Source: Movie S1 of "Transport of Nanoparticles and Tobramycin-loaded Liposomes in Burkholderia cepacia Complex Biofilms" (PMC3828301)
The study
The authors use single particle tracking to follow charged fluorescent nanospheres in biofilms of Burkholderia cepacia complex bacteria, as a model for how antibiotic-carrying liposomes might travel, and test liposomal tobramycin on such biofilms.

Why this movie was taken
It shows positively charged (DMEDA-modified) polystyrene nanospheres, about 0.23 µm across, in a B. cenocepacia LMG 16656 biofilm grown for 24 h in a glass-bottom dish. Particles were added just before recording at room temperature, on a wide-field laser fluorescence microscope with a 100x objective. The spheres are yellow-green fluorescent; bacteria were stained with Syto 59 for a second colour channel. The single greyscale panel is presumably the nanosphere channel (not stated). The caption mentions no dornase alfa (a DNA-degrading enzyme used in some experiments), so the biofilm is probably untreated. Methods give 5 s movies with 39.2 ms between images; this file has 88 frames, so its exact timing is uncertain. No clock or scale bar is visible.

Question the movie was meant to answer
How do positively charged nanospheres move and distribute in this biofilm, and do they all behave alike?

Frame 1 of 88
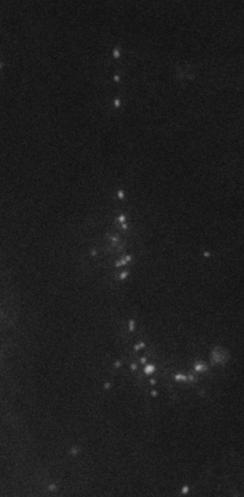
A Burkholderia cenocepacia biofilm consists of rod-shaped bacteria gathered in clusters within a hydrated matrix that they secrete, typically polysaccharide, protein and extracellular DNA, with water-filled space between. The cells and much of this matrix carry negative charge, so a cationic particle can be captured electrostatically, whereas a free 0.23 µm sphere in watery fluid should diffuse rapidly. The positively charged nanospheres therefore test whether a drug carrier would roam the biofilm or be held, and by which component.

Already the nanospheres are unevenly distributed: many lie in a broken string that runs down the field and bends sideways at its lower end, while large regions on either side are nearly empty. Randomly diffusing spheres would rarely make such a line, so they probably decorate an unlabelled matrix strand, with extracellular DNA a good candidate because its phosphate backbone is anionic. The border of a cell cluster could produce a similar pattern, and the bacteria are not visible here to decide. Several spheres sit in pairs or short rows, and one much brighter spot is probably several spheres together. Scattered singles lie off the line, and the faint discs are probably spheres above or below focus. One frame cannot show which are bound; movement will tell.

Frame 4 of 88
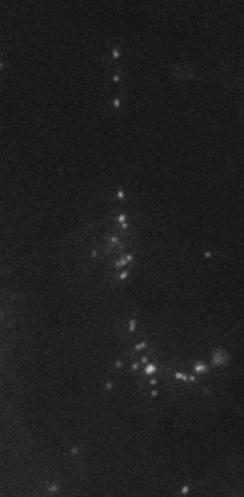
The nanospheres of the string are being held in place: every one keeps its neighbours and its place in the order, and the steps are smaller than one sphere's image. If these frames are about 39 ms apart, a free sphere this size in water would typically wander about a micrometre in this time, several times its own diameter, and the string would already be scrambled. This supports the earlier idea that the spheres decorate an anionic structure, probably by electrostatic binding, though physical trapping would look similar.

The hold is not uniform. The sideways arm at the lower end shifts slightly and returns, and its short row of spheres bends a little, while the brightest spot beside it barely moves. Such wobble would suit a soft, thermally fluctuating strand better than a rigid cell surface, but three intervals are too few to be sure. Most isolated single spheres off the line also barely move, so they are probably bound too, to matrix, cells or glass. The exception is a very faint, out-of-focus sphere below the arm, which shifts by about one sphere image in the first interval. It is so dim that its position is uncertain, but it may be only loosely held.

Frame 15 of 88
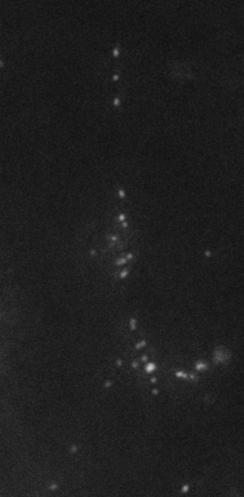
The biofilm keeps its grip on the nanospheres of the string: none leaves it, joins it or changes place with a neighbour over eleven frame intervals. At the assumed frame rate that is about 0.4 s, in which a free sphere would typically wander nearly 2 µm, so capture now looks sustained rather than momentary. The slight shift shared by the spheres on and off the line is most likely sample or stage drift rather than transport.

One sphere is not so held. The faint one below the arm works away from the arm by nearly two sphere images, first moving outward and then back inward, while remaining out of focus. A loose tether or hindered diffusion could both give such a wander.

The sideways arm still moves independently of the drift. Its short row of spheres flexes, and the outermost sphere dims and recovers, probably by bobbing through the focal plane, while the bright cluster beside it and the string above stay nearly still. That back-and-forth motion fits thermal fluctuation of a loosely anchored, compliant part of the matrix. The spheres are thus unequally held; whether they are bound to extracellular DNA, other matrix or cells remains unresolved.

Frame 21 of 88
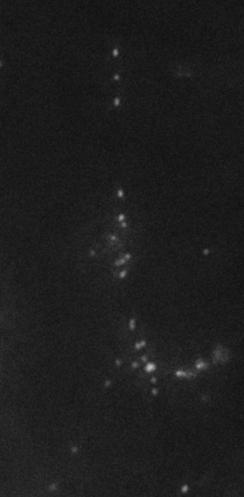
The biofilm still holds every nanosphere of the string and arm: over these six intervals none escapes, arrives or overtakes a neighbour. The close pairs add a new clue, because the upright pair and the slanted pair below it keep their orientations. If the assumed frame rate is right, a freely tumbling doublet this small in water would lose its orientation well within this 0.24 s. Its members are therefore probably each attached, or the pair is held at more than one point, which would make the capture stronger.

The sideways arm remains compliant. Its short row blurs and its outermost sphere dims again, probably as the arm bends in and out of focus, but its distance from the bright cluster fluctuates without a trend. The lone sphere to the side of the string makes a slight step in the last frame, too small to call release. The faint sphere below the arm has far more freedom: it swings inward by more than one sphere image and then back outward, mostly in a single interval, without moving much farther from the arm. The spheres thus differ in how loosely they are held, and nothing on the string shows net transport.

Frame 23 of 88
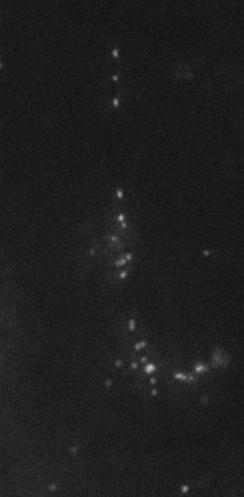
The nanospheres on the sideways arm now swing together, as if the strand holding them pivots near the bright cluster. Over two intervals the arm dips slightly. After allowing for the small drift shared by the whole field, the displacement is least in the row nearest the cluster, larger in the next group and largest at the faint disc at the tip, while the sideways gap between cluster and row hardly changes. Independently diffusing spheres would not move in such a graded way, so they are probably carried by one continuous, flexible tether anchored at the inner end.

The disc's participation suggests that it is one or more out-of-focus spheres on the same strand, which would then continue out of the focal plane. Thermal bending remains the likeliest driver, although weak fluid flow could also push the arm. The loose sphere below the arm steps away by about one sphere image and comes straight back, so it does not share the arm's swing and steady flow past both is unlikely. The other spheres keep their arrangement, so this is motion of the matrix with its cargo, not release. The strand's composition is still unknown.

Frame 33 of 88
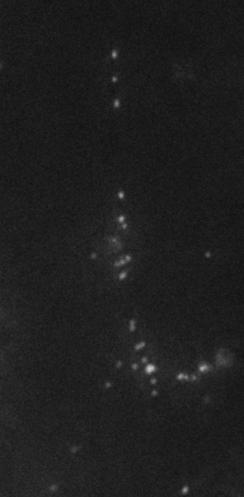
The matrix strand carrying the sideways arm flexes along its length rather than swinging as one piece. Over these ten intervals the gap from the bright cluster to the arm's inner row changes little. The outer group and the faint disc at the tip move outward together, mostly in the last two intervals. Their projected distance from the cluster grows by about half a sphere's image, so a bent or tilted strand has probably straightened or rotated toward the focal plane; true stretching is possible but not required. This refines my pivot picture: much of the give lies between the row and the outer group. A single late displacement could still be a thermal swing that will reverse.

The loose sphere below the arm travels farther than any of these. It works outward by about two sphere images and sharpens near the end of that excursion, so it has come closer to the focal plane, then moves back inward by about one and a half in the last two intervals. Reversal suits Brownian motion rather than flow.

In the middle of the string, one sphere fades into a diffuse disc while its neighbours stay sharp, so that site probably lets its cargo move in depth. No sphere of the string changes order.

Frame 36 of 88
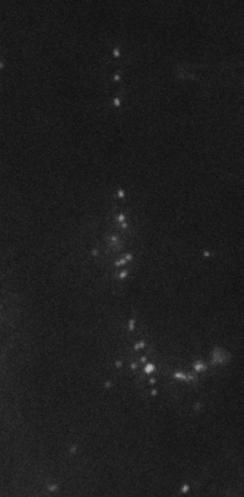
The matrix strand in the sideways arm has relaxed back toward the bright cluster, so its earlier outward move was probably a thermal swing rather than lasting extension or transport. The outer group recovers most of its inward distance, about half of it in the first interval, and the tip disc follows less evenly, while the gap from cluster to inner row changes less. The far end of that row also closes up late, confirming that the strand bends between its spheres.

The faint, out-of-focus sphere below the arm goes on wandering, and now makes its clearest move. Over three intervals it steps inward and away from the arm, by roughly two and a half sphere images in total, while its neighbours barely shift. This takes it out of the zone it had explored so far, so it is probably loosely tethered or diffusing freely above or below the focal plane. Three steps cannot separate these, and the other spheres remain confined.

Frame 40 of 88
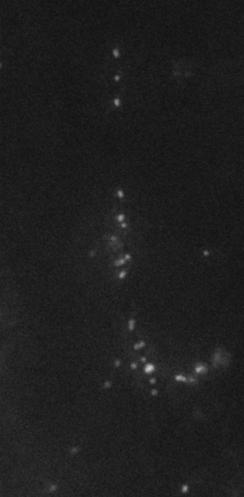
The one weakly held nanosphere, the faint one below the arm, keeps moving while the biofilm grips the rest. It barely shifts for two intervals, then jumps inward and away from the arm by nearly two sphere images, and next swings back outward while still going farther from the arm. It also becomes dimmer and broader, so it is probably moving in depth too. The reversal argues against steady flow and suits Brownian motion, either hindered diffusion or a long, loose tether; only continued departure would favour a free sphere.

The strand with the sideways arm dips slightly again in the last interval, its row and outer group together, while the bright cluster stays put. The row's outer end blurs, and the bobbing sphere in mid-string sharpens and then loses its core, as does a faint sphere beside it. These repeated, reversible excursions support thermal motion of cargo that remains bound.

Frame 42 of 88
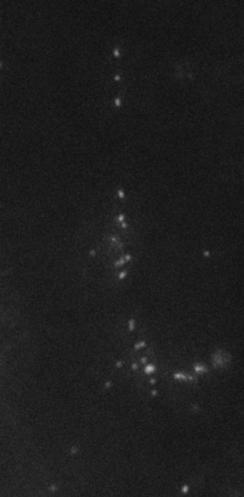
The loosely held nanosphere below the arm turns back, so the biofilm may be restraining it after all. Over two intervals it steps back toward the arm by slightly more than one sphere image while drifting inward, and its diffuse disc tightens, so it is probably nearing the focal plane. This weakens the idea of steady departure and suits a long, slack tether or hindered diffusion in a small matrix pore; a free random walk also reverses, so two steps cannot decide.

The strand in the arm also recovers from its dip. Its inner row rises and moves closer to the bright cluster by up to about half a sphere image, whereas the outer group shifts less and the tip disc hardly at all. That corrects my picture of a hinge with a nearly fixed inner gap and the greatest motion at the tip: the stretch beside the cluster also gives, and different segments bend at different times, as expected of a flexible, thermally driven strand. The mid-string sphere partly regains its core, and no sphere of the string changes order.

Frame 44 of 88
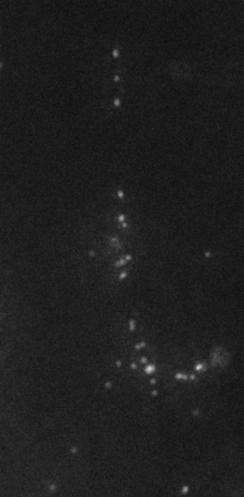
The weakly held nanosphere below the arm makes its largest excursion yet, so its return in my last note was not the start of lasting recapture. It jumps away from the arm by nearly two sphere images in one interval, then regains roughly half of that in the next. Its image becomes more compact, so it is probably closer to the focal plane. Steps this large approach those of free diffusion, so the sphere is probably in a fluid-filled space, although a long, slack tether could allow the same back-and-forth.

The strand of the arm rearranges locally. The inner row keeps its distance from the bright cluster, but its last sphere separates from its neighbours and sharpens. The outer group swings outward and then back, rising and coming into focus, while the tip disc remains blurred. This fits bending in depth between attachment points. The mid-string sphere blurs again, and binding holds elsewhere.

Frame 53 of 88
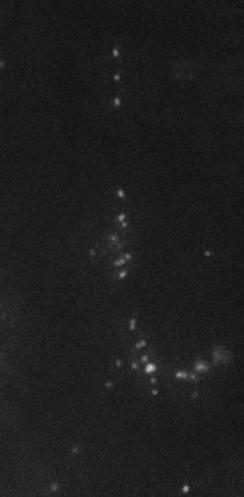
The most mobile nanosphere makes a large return toward the arm. For six intervals it lingers at the far end of its range while it fades almost completely, then climbs by about three and a half sphere images net, mostly in the last few intervals, and becomes visible again. It has probably moved out of the focal plane and back, although the faint phase leaves some doubt that it is the same sphere. The return brings it to the distance from the arm at which it had spent the earlier part of the recording. That is what a long tether or a confining pore would do, but the distance covered in about 0.35 s is no shorter than a random walk with its own step size would give, so this return alone does not prove restraint.

The arm's strand bends in depth at different times along its length. The outer group blurs at once and stays blurred, whereas the inner row's last sphere fades and then largely recovers. The mid-string sphere briefly regains its core. All spheres of the string keep their order, so binding still dominates.

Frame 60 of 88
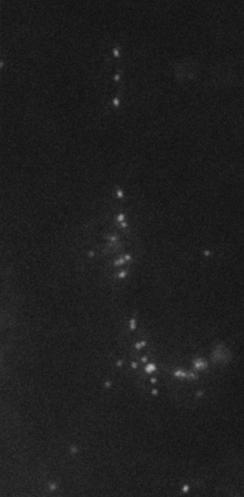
The biofilm is probably confining its most mobile nanosphere. Over these seven intervals, about 0.27 s at the assumed frame rate, the sphere below the arm moves outward, fades, returns inward, then dips away from the arm as it sharpens, and finally climbs back. It ends less than about one sphere image from its start, whereas a free sphere would typically wander well over a micrometre, several sphere images. This adds weight to a slack tether or a confining pore and weakens my earlier suggestion of nearly free diffusion, though it does not separate the two.

The arm's strand keeps bending in depth. The outer group sharpens at first, blurs again, then rises slightly and moves a little toward the bright cluster; the last sphere of the inner row stays distinct longer before blurring. The tip stays a diffuse disc. Pairs and string order persist, so the nanospheres differ in freedom of movement, but none clearly travels through the biofilm.

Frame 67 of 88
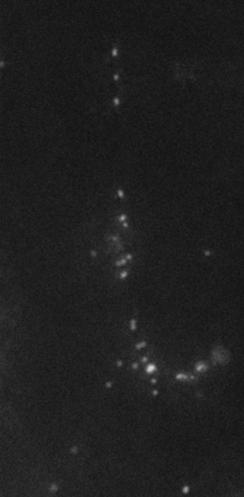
The biofilm still seems to confine its most mobile nanosphere, probably on a slack tether or in a small pore. The sphere below the arm first shifts slightly inward, then moves away from the arm, wavering, by about two sphere images. It returns abruptly in one interval, then ends close to where it began, but so faint and broad that it has probably left the focal plane. Another return after a large excursion favours confinement, with the caveat that the faint disc may not be the same sphere.

The lone sphere beside the string steps about half a sphere image and comes straight back while the bright cluster stays put, so its own attachment probably gives a little. In the arm, the row's last sphere separates, blurs and sharpens again, and the outer group becomes more compact, blurs and partly refocuses, as expected of a bending strand. The mid-string sphere loses its core again. No sphere of the string changes order, so the loads remain bound.

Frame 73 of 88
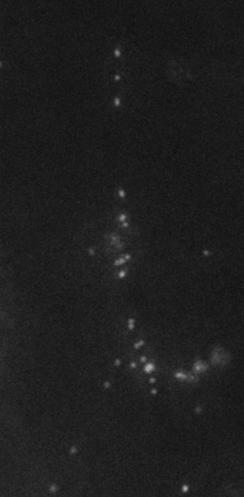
The most mobile nanosphere again moves to the far end of its range. The sphere below the arm, faint at the start, works away from the arm over five intervals, wavering sideways, and then turns back by nearly one sphere image. Its net displacement is about three sphere images, and it ends more compact, so it has probably returned toward the focal plane. This brightening makes it likelier that the earlier faint disc was the same sphere. The excursion resembles those it has reversed before and is consistent with a slack tether or pore, but a return has barely begun.

The upper string leans: its topmost sphere shifts sideways most, by over half a sphere image relative to the lower string, and the two below and the next one down somewhat less, while the lower string and the off-line spheres do not follow. A graded lean across the string's axis, with the spacing along it preserved, suggests a flexible support held more firmly lower down, so my earlier "nearly still" was too strong for the upper part. In the arm, the row's last sphere repeatedly sharpens and blurs; no bound sphere escapes.

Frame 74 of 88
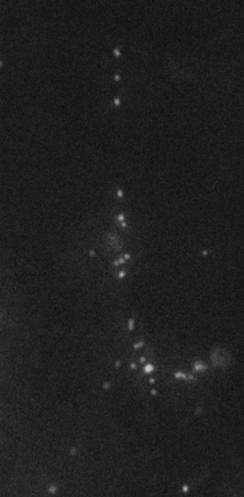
The biofilm keeps its nanospheres bound through this single interval, with only small local adjustments. The mobile sphere below the arm hardly moves sideways but becomes fainter and broader, so it has probably left the focal plane again. The return hinted at in the last note has therefore not developed, and one step cannot tell a slack tether from a pore.

The middle of the string shifts slightly sideways while the topmost spheres barely move, and the lower string with its bright cluster dips a little while the arm's row and outer group hold their level. The support is therefore probably not one rigid rod, although shifts this small are close to the usual frame-to-frame jitter. The disc at the arm's tip spreads into a fainter, more even disc, as expected if that end bends further out of focus. The close pairs keep nearly the same orientation and no sphere changes order, so capture persists.

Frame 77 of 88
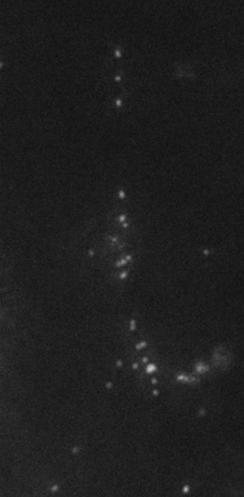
The biofilm continues to hold the nanospheres, and the loosest one makes no headway. The sphere below the arm stays faint for two intervals, then sharpens as it shifts slightly outward. Beyond the small sideways shift shared by much of the field, it has hardly moved, so it has probably re-entered focus on the same slack tether or in the same pore.

The arm's strand bends again. Its inner row dips by about a third of a sphere image relative to the bright cluster, mostly at first, while its far end and the outer group blur together and then partly recover. The mid-string sphere regains a small sharp core, another reversible excursion in depth.

A very diffuse disc well off the upper string tightens without much sideways displacement. It is probably a sphere nearing the focal plane, and a free one would be expected to wander farther sideways, so it too may be restrained, though it is too faint for certainty.

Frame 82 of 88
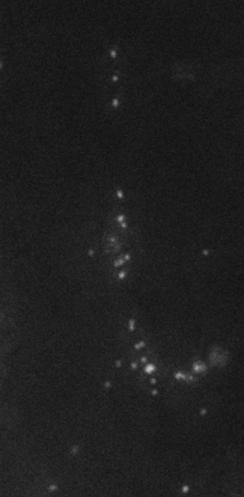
The biofilm's loosest nanosphere again comes back on its own steps, which makes restraint by a slack tether or small pore more convincing. The sphere below the arm rises toward it by about one and a half sphere images in all, steps inward by about as much, then stays there for two intervals. In the last interval it jumps outward and away from the arm, sharpening close to where it started. A free walk could retrace its steps once, but repeated returns make that less likely.

The upper string swings sideways late in the interval. Its top three spheres first move together by about half a sphere image relative to the lower string; then the lower two spring most of the way back while the topmost stays displaced. The lower string hardly takes part. The support is therefore flexible, held more firmly lower down, and free to bend between the top spheres as well.

The arm's outer group becomes more compact and its inner row rises by just under half a sphere image, while the tip stays diffuse. The mid-string sphere sharpens slightly and blurs again. No bound sphere escapes.

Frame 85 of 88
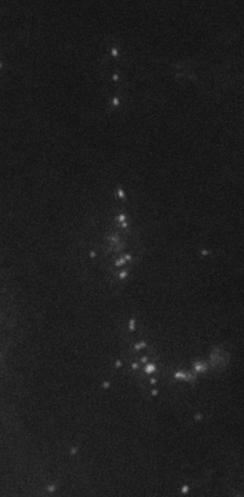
The biofilm still leaves slack to its loosest nanosphere, whose random motion again takes it to the far edge of the space it has been exploring. The sphere below the arm first steps inward and slightly toward the arm, then outward and a little closer while fading. In the last interval it jumps away from the arm by nearly two sphere images, ending about one and a half sphere images from where it began, dimmer than before and probably partly out of focus. Brownian motion inside a pore or on a slack tether would produce such a jump without any pulling, and this departure has not yet been reversed.

The strand in the arm makes a small dip and recovers, its inner row and outer group moving together while the bright cluster stays put. Its tip disc spreads and thins, so that end probably bends farther out of focus. The mid-string sphere also loses its core. All bound spheres keep their order.

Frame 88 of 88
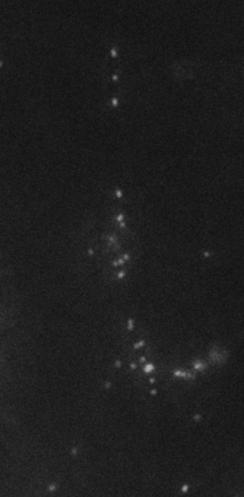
The loosest nanosphere stays at the far edge of its range: the departure left open in my last note has not been reversed. The sphere below the arm steps inward by more than one sphere image, fades on its way back out, then regains focus almost exactly where it started. It turned back at this distance earlier too, which fits the limit of a pore or a slack tether, but the recording stops before it can return.

The arm's strand dips, then rises, carrying row and outer group together by over half a sphere image relative to the bright cluster, while the mid-string sphere regains a small core. The lone sphere beside the string ends slightly farther from it, within its usual play.

Through the recording, about 3.4 s if the assumed rate is right, no string sphere escaped or changed order. The cationic spheres thus differ in slack: the bound ones show no net transport, whereas the loose sphere ends about five sphere images from where it began, after going out, back and out again. The flexing, sphere-decorated line fits an anionic matrix strand, possibly extracellular DNA, but only enzyme treatment or a DNA stain could identify it. Positively charged liposomes would probably be captured similarly.

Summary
In this biofilm the secreted matrix, probably with bacterial surfaces, captures the cationic nanospheres and leaves thermal motion to jiggle them. Times assume 39.2 ms per frame. From the start, many spheres decorated a line with a sideways arm, and their order never changed over 3.4 s, although free spheres would scatter within a few frames. Binding to an anionic strand is the likeliest cause. Extracellular DNA is one candidate: it is abundant in 24 h B. cenocepacia biofilms (PMC3682984) and essential to this species' streamers (PMC10710452).

The support was soft. The arm swung outward by about 1.25 s (frame 33) and relaxed by 1.4 s (frame 36), with segments bending separately. The upper string swayed across its own axis throughout, most clearly near 2.8 s (frame 73) and, in the opposite direction, near 3.15 s (frame 81), while the lower string and bright cluster hardly moved. A mid-string sphere repeatedly blurred and sharpened, suggesting bobbing in depth.

One sphere below the arm wandered from the first frames, often by about one sphere image per interval. It stayed near the arm until about 1.3 s, moved away by 1.65 s (frame 43), returned by 2 s (frames 51–69), then left again and ended about five sphere images from its start (frame 88).

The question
The movie answers this partly. Most positive spheres are immobilised and unevenly distributed, concentrated along one line with scattered singles elsewhere: frames 1, 33, 44, 74 and 88 show nearly the same arrangement. They do not all behave alike. The lower string is held most firmly, the upper string sways, the arm flexes with its cargo, and the sphere below the arm roams a limited area (compare frames 1, 43, 57 and 88). No sphere visibly crosses the biofilm. In the study's companion movie of a B. dolosa biofilm, cationic spheres also line up and barely move.

The movie cannot show what binds the spheres, because bacteria and matrix are unseen, nor whether charge is responsible, because there is no negatively charged comparison. Frame timing and scale are uncertain, so no absolute diffusion coefficient follows.

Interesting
First, sway of the string is mainly sideways and fades from its top toward the bright cluster, so a soft strand anchored lower down may carry the spheres. I am fairly confident of the flexing, less of a strand, and unsure of its composition. Extracellular DNA staining during tracking, then dornase alfa, would test this; loss of DNA should free or loosen the spheres.

Second, the loose sphere's displacement stopped growing after about 0.7 s, although its single steps were large. This suggests a pore or slack tether a few sphere images across, but one track is weak evidence: an unconfined random walk would sometimes look the same, and the sphere often defocused. Longer three-dimensional tracking would distinguish a fixed limit from chance.

Third, the gaps between the top three spheres, and one gap lower in the string, agree within about 2%, each roughly five sphere images. The spacing could reflect binding at the junctions of end-to-end bacteria, or chance. This is a guess from few spheres. Simultaneous Syto 59 imaging, with spacings measured on many strings, would test it.

